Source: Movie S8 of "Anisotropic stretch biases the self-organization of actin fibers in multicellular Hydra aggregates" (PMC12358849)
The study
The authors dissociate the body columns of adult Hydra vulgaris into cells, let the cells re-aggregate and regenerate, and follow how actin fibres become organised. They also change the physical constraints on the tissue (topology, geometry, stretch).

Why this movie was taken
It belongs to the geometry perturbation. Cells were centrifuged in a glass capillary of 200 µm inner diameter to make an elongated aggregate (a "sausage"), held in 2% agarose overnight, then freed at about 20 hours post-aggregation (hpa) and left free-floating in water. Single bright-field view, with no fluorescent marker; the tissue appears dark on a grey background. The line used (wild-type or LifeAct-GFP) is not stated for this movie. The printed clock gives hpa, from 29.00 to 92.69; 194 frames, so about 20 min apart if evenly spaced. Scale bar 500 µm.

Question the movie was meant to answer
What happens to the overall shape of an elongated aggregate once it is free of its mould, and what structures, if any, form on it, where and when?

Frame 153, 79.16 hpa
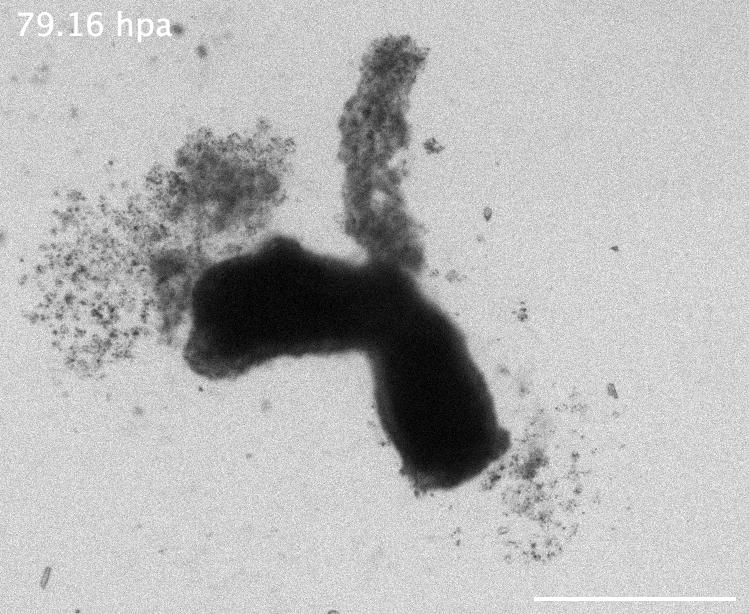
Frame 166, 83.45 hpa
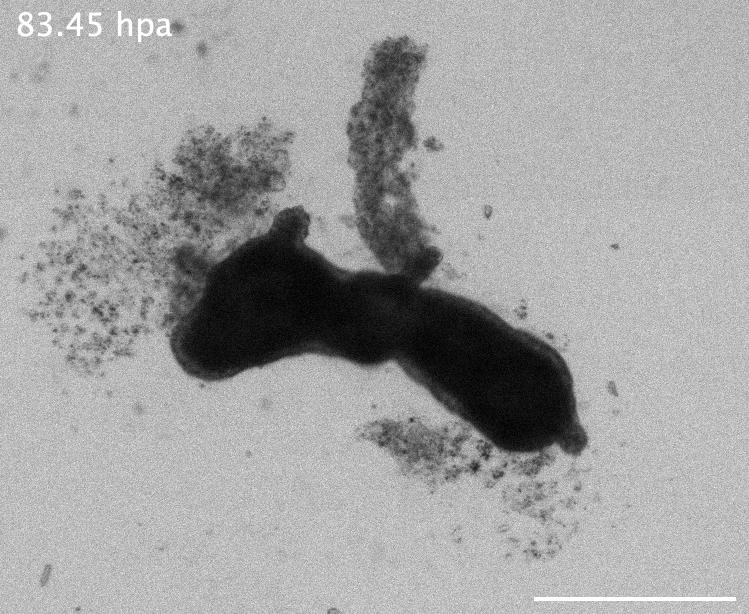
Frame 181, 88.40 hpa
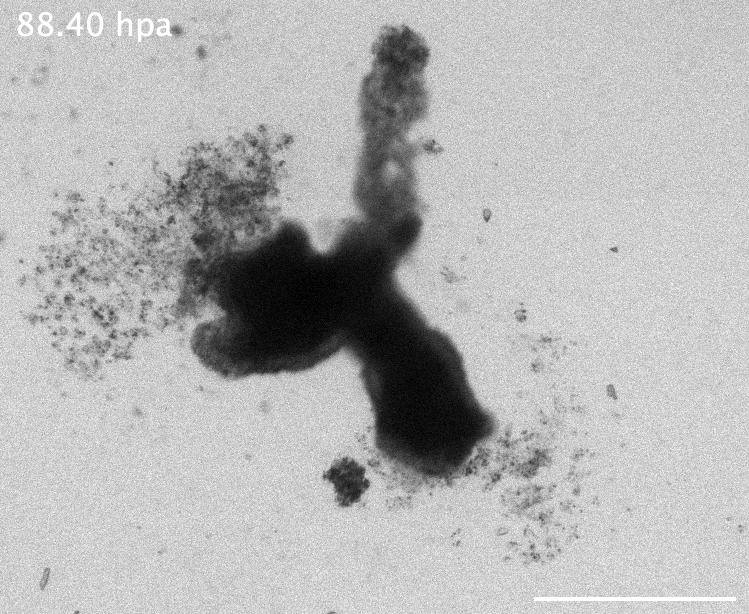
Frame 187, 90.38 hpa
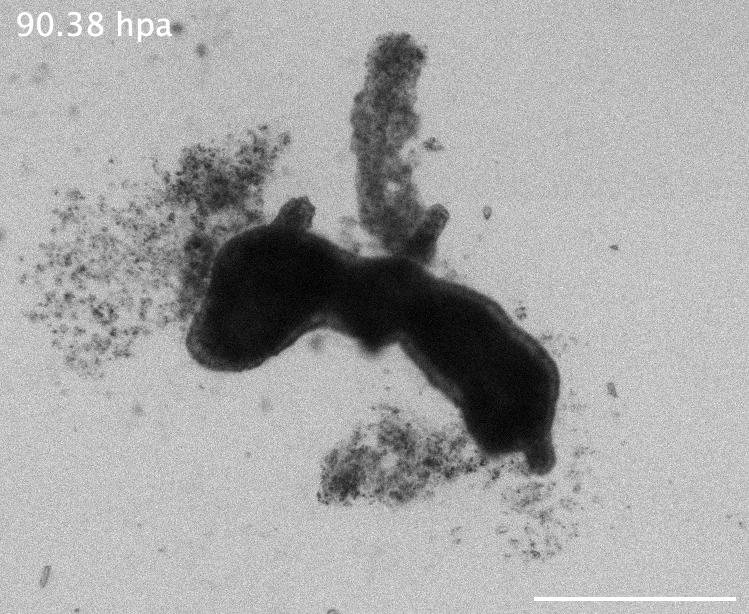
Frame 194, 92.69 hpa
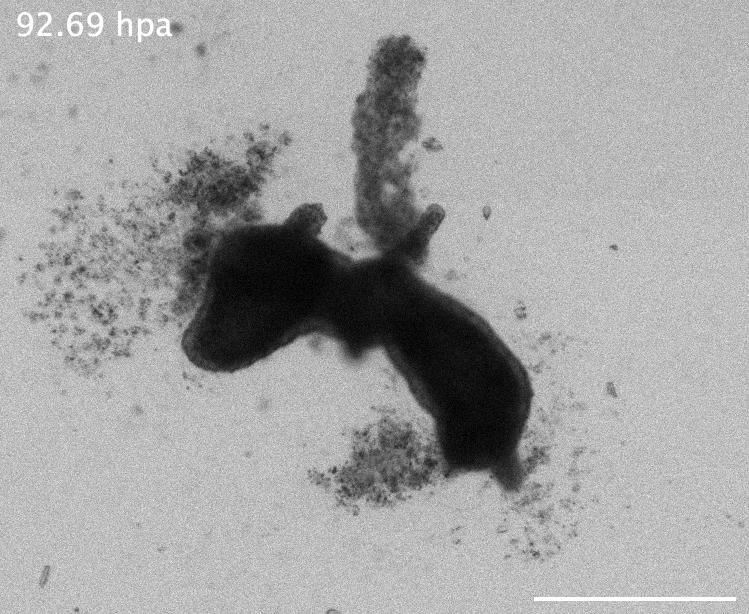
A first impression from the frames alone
Two buds form on opposite sides of the mid-body neck, which may be a head-forming region away from both ends. Frames: a dark knob stands beside the strand's base from 79.49 hpa. It becomes a smooth, round-tipped finger by 88.73 and reaches about 150 µm late on. A point on the inner side of the same neck appears at 87.74 and is a finger of roughly 100 µm by 91.04. Inference: opposed tentacles at one level could be part of a ring around a mid-body organiser. One would then expect head formation at a constriction, not only at the ends of a long body. The inner bud is blurred and disappears in folds, so it is the weak half of the claim.

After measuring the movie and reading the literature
Two tentacle-like buds at a Hydra sausage's waist
In one sausage-shaped clump of re-aggregated Hydra cells a clear tentacle-like finger, and probably a second one opposite it, appeared at the waist; nothing shows that a head was forming there, and the paper's fixed samples already show heads and tentacles away from the ends.

No test for a head organiser can be run here: the movie is single-plane bright field, ends at 92.69 hpa and shows no mouth, actin aster or Wnt3 signal. The claim of a mid-body organiser is therefore undetermined, from one animal.

A Hydra aggregate has no inherited axis; it inflates, ruptures, then grows tentacles and one or several heads. What is seen is this. The outer bud is real: a knob beside the shed strand from frame 154, distinct by about frame 159, and by frames 183-194 a smooth, round-tipped finger about 150 µm long, by hand reading. A tentacle is the obvious identity, though unmarked.

The inner point is less secure. A scan finds it in 6 of 16 frames from 179 on and in 0 of 89 before, and changing threshold and radius leaves 5-7 of 16 against 0 of 89. Against it, the same detector reports 53-160 residuals elsewhere on the outline, and the point is blurred and disappears whenever the body bends. The fold test favours a true bud only for frame 189, with 77 µm against 9-27 µm in matched earlier outlines; for the other three references it does not separate. I hold it as a second tentacle at 60-65%.

Two projected fingers across a waist could share a head, belong to two neighbouring heads, or be stray. The out-of-plane neck cone leaves room for an extra head, at about 30%.

The waist was also where a strand was expelled at about 47-49 hpa. In regenerating fragments rupture holes favour the future head (PMC11925399). Within this animal the correspondence is poor: of three discharge regions only the waist later bears buds at its outlet, and the shoulder bud arose without a discharge. I do not claim a link.

Heads away from the ends are already visible in the source paper: Fig. 3E has a large lobe at the measured midpoint, SI Fig. S4B labels non-terminal heads and tentacles, also beside a constriction, and the text says the two tips do not fix head number. Movie S9, the only other sausage movie, has a side lobe with a finger near the waist and a small bump on the opposite flank. What is left as new is a live view of one such waist.

In short: one bud confirmed, one probable, organiser and cause untested, and an outcome ordinary for this preparation. Actin or Wnt3 imaging of waists after 93 hpa, scored against rupture sites in many sausages, would decide.

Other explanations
1. Two tentacles of different neighbouring heads, near the waist by chance: about 40%. For: buds also stand on the shoulder and right tip. Against: similar level and late timing; not separable from the one-head reading here.
2. Ectopic tentacles without an organiser: about 15%. For: the SI admits features intermediate between head and tentacle; ectopic tentacles form in compressed regenerates (PMC11740953). Against: nothing direct.
3. Inner point is a fold, pucker or adherent debris: about 35%. For: posture dependence, blur, similar residuals elsewhere. Against: 0 of 89 earlier frames at this site; frame 189 posture match.
4. Outer finger is part of the strand: under 5%; smooth edge and round tip unlike the granular strand.
5. Focus or processing artefact: under 3%; the finger is in focus and persists.

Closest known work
Nearest: PMC12358849 (source; opened): same tissue and geometry, fixed sausages with mid-body heads and tentacles. Left as new: only a live time course of one waist with one sure and one probable bud.
PMC11925399 (opened): in regenerating fragments, 33 rupture holes in 19 movies, all at actin foci, biased to the future head. Same: opening site later near head-type structures. Differs: ordered fragments, first 24 h, actin imaged.
PMC9349251 (opened): fused head-to-head rings form a head in the middle in 85/145 regenerated samples. Differs: inherited polarity.
PMC11740953 (opened): compressed tissue gives extra heads and ectopic tentacles. Differs: cut tissue, compression.

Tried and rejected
Automatic length of the outer finger: merges with the strand. First scan returned no output, unused. Lower-profile bump in bent postures: measures the arm, up to 261 µm. Discharge sites as predictors of buds: 1 of 3 regions matches clearly, so not claimed. Onset of the inner point at 87.74 hpa: not claimed, because the flank was slightly convex earlier. Literature search found no report of opposed buds at an aggregate's waist; limited to open-access titles and abstracts.

